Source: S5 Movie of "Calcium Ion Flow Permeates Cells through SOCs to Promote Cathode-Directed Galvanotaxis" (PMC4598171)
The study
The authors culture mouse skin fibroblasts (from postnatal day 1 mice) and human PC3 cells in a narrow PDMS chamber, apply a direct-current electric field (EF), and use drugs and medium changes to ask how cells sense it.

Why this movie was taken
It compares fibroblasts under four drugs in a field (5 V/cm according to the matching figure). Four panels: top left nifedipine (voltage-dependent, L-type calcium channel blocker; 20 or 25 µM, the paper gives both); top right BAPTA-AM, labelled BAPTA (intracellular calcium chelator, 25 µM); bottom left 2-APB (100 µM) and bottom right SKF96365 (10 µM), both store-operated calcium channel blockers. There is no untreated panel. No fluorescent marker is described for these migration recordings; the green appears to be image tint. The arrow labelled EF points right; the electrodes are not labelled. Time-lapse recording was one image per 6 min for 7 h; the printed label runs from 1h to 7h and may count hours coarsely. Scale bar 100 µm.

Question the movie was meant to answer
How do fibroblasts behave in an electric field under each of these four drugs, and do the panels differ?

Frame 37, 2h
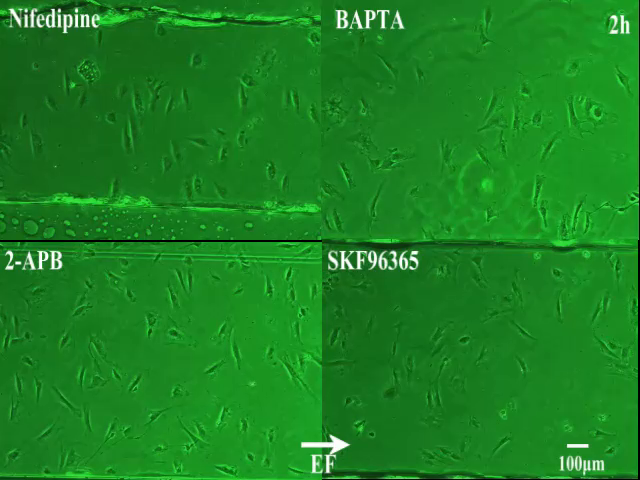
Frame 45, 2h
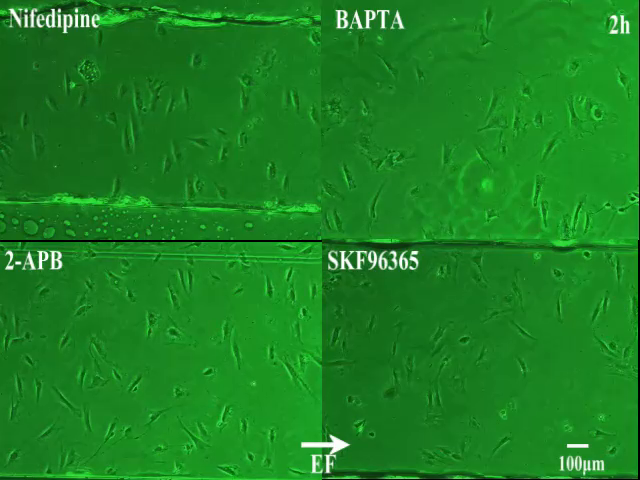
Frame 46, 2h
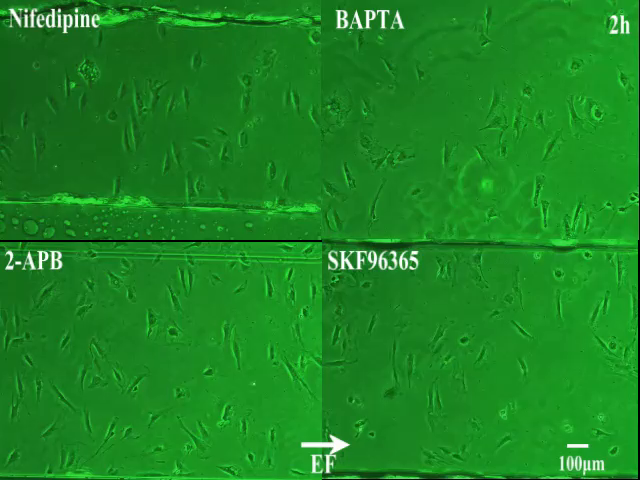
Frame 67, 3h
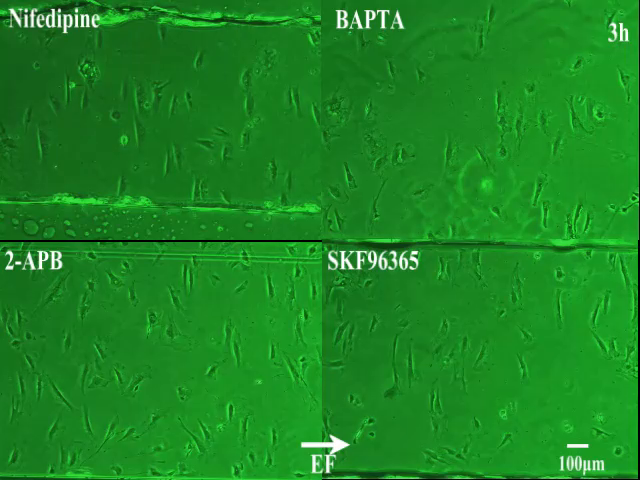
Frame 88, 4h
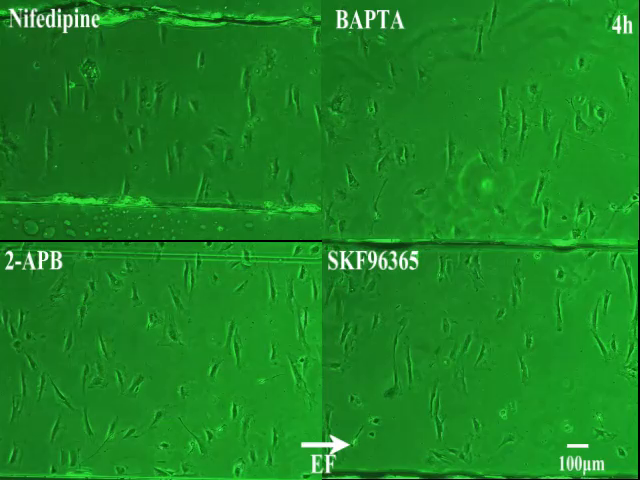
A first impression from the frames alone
Buffering calcium leaves travel intact while the store-operated blockers reduce it. Seen: BAPTA cells creep in the arrow's direction about as well as nifedipine cells, while 2-APB cells go about half as far and SKF96365 cells hardly at all. If all three acted by lowering bulk calcium, BAPTA should look like the blockers. Established: 2-APB and SKF96365 hit other targets, including TRP channels. Inference: the lost travel may come from a non-calcium role of a channel, from membrane potential, or from calcium very close to a channel mouth. Incomplete or fading BAPTA loading over seven hours is the main dull explanation.

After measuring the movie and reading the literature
Calcium buffer spares, two channel blockers slow, electric-field travel
In one chamber per drug, skin cells given a calcium-absorbing chemical travelled along an electric field about as fast as cells in the nifedipine control, while two blockers of store-operated calcium channels cut average travel to roughly half, as the authors themselves plotted and discussed.

What is missing comes first: nothing here measures calcium, voltage or channel block, and each drug has one chamber, so cause is untested and the counts are tracklets rather than replicates.

Mouse skin fibroblasts in a 5 V/cm field turn side-on and creep toward the cathode. The first reader saw BAPTA cells keep up with nifedipine cells, 2-APB cells go half as far and SKF96365 cells hardly move.

I tracked dark cell bodies. Most wall positions drift under about 1.4 px; a brightness jump in the SKF panel at frames 45-46 moves nothing. Cathodal velocities are 12.5 um/h in nifedipine (n=53), 10.5 in BAPTA (54), 7.1 in 2-APB (79) and 6.3 in SKF96365 (54); the order survives dropping frames 1-46. The method gives 11.2 for untreated S1 and 0.4-1.6 for La3+, Ni2+ and Gd3+ in S4.

Several results narrow the claim. SKF cells do move, about as fast on average as 2-APB cells, though less straight (cos 0.47 against 0.69); an image-shift check does put SKF lower, at 0.8-3.0. BAPTA against 2-APB is p=0.18 in an unweighted tracklet test. And the blockers are not slow throughout: in hour 2 they run at 9.7 and 8.7, near BAPTA's 10.8, separating in hours 3-4.

BAPTA cells make no cathodal progress in hour 1 (-2.5 um/h), which could suggest a block that fades. But 2-APB (-0.6) and SKF (1.1) stall too, and S1 starts slowly (4.1; p=0.11 against BAPTA). Nifedipine is the exception in this movie, and Sr2+ in S4 also starts early. A small BAPTA-specific delay is not excluded.

Fig 4 plots this comparison, BAPTA and nifedipine at control level and both blockers significantly reduced. The text states that BAPTA-AM failed to inhibit, cites earlier reports, and offers insufficient chelation or calcium passing through the cell; the Discussion calls through-flow speculation. The paradox is the authors' own.

The parts read give no BAPTA loading protocol or proof of buffering, so unverified buffering is my leading explanation. Off-target action is plausible from established pharmacology, and 2-APB has dose-dependent effects on osteoblast travel, yet Orai1 siRNA reduces PC3 travel. I rate the finding as already in the source paper, with low interest; calcium imaging of BAPTA-loaded cells while they travel would be the deciding test.

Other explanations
1. BAPTA fades, so travel recovers. For: -2.5 to 10.8 um/h from hour 1 to 2. Against: 2-APB (-0.6 to 9.7), SKF (1.1 to 8.7) and untreated S1 (4.1 to 9.2) are also slow in hour 1; BAPTA vs S1 p=0.11, vs 2-APB p=0.18. But BAPTA vs nifedipine p=3e-7, vs Sr2+ 0.00025, vs SKF 0.042, so a small BAPTA delay is not excluded. As reason for the lag 15%; loss of buffering before travel starts stays untested.
2. Blockers mainly slow motility rather than sensing. For: Fig 4 mean speed falls to about 7-7.5 with 2-APB cos about 0.76; 2-APB cos 0.69 vs BAPTA 0.72 in my tracks. Against: SKF cos is lower in both (about 0.56; 0.47). Likely for 2-APB, partial for SKF.
3. Off-target action (TRP channels, IP3 receptors, voltage), 20%. For: known pharmacology; a screen found Kir4.2. Against: Orai1 siRNA in PC3. Untested here.
4. Chamber artefact, 5%. For: one chamber each, unequal densities, no field readout. Against: small drift, order kept without frames 1-46, Fig 4 pools three experiments.

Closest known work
PMC4598171 (opened, source): the same result with statistics, and the same paradox discussed. Left as new: only an hour-by-hour time course, which is not BAPTA-specific, and an untested off-target reading.
PMC6920109 (opened): human osteoblasts in DC fields, 2-APB at 8 uM arrests and 40 uM restores migration, TRPM7, L- and T-type blockers without effect; different cell, anodal migration, no BAPTA in the passages read.
PMC4603535 (opened): ion-transporter RNAi screen finds Kir4.2/polyamines; supports non-calcium routes, no BAPTA in the passages read.
PMC10376471 (opened, one passage): cites a murine fibroblast study where SOC and T-type but not L-type block attenuates cathodal migration, apparently the source paper (inferred).
Source refs 28 and 33, cited for BAPTA not inhibiting galvanotaxis, not opened.

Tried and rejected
First tracking (40-point minimum) included wall debris and only 11 SKF tracks; replaced. Ensemble image shift, lag 1 h, four windows: nifedipine 9.5, 11.0, 7.4, 8.3; BAPTA 0.7, 7.0, 8.8, 9.1; 2-APB 2.0, 6.1, 4.4, 5.3; SKF 3.0, 0.8, 1.9, 0.8: it keeps BAPTA above both blockers after the first window, with little gap to 2-APB in the second, and puts SKF well below 2-APB, unlike the tracked means; static debris and still cells may pull it down. BAPTA lag as sign of fading: rejected as BAPTA-specific because 2-APB, SKF and S1 are also slow in hour 1. SKF late fall as cumulative block: not pursued, since Sr2+ also falls, from 15.8 to 4.5-8.1. La3+ hour-1 value of -11.7 unexplained. Splice and drift as causes: rejected.

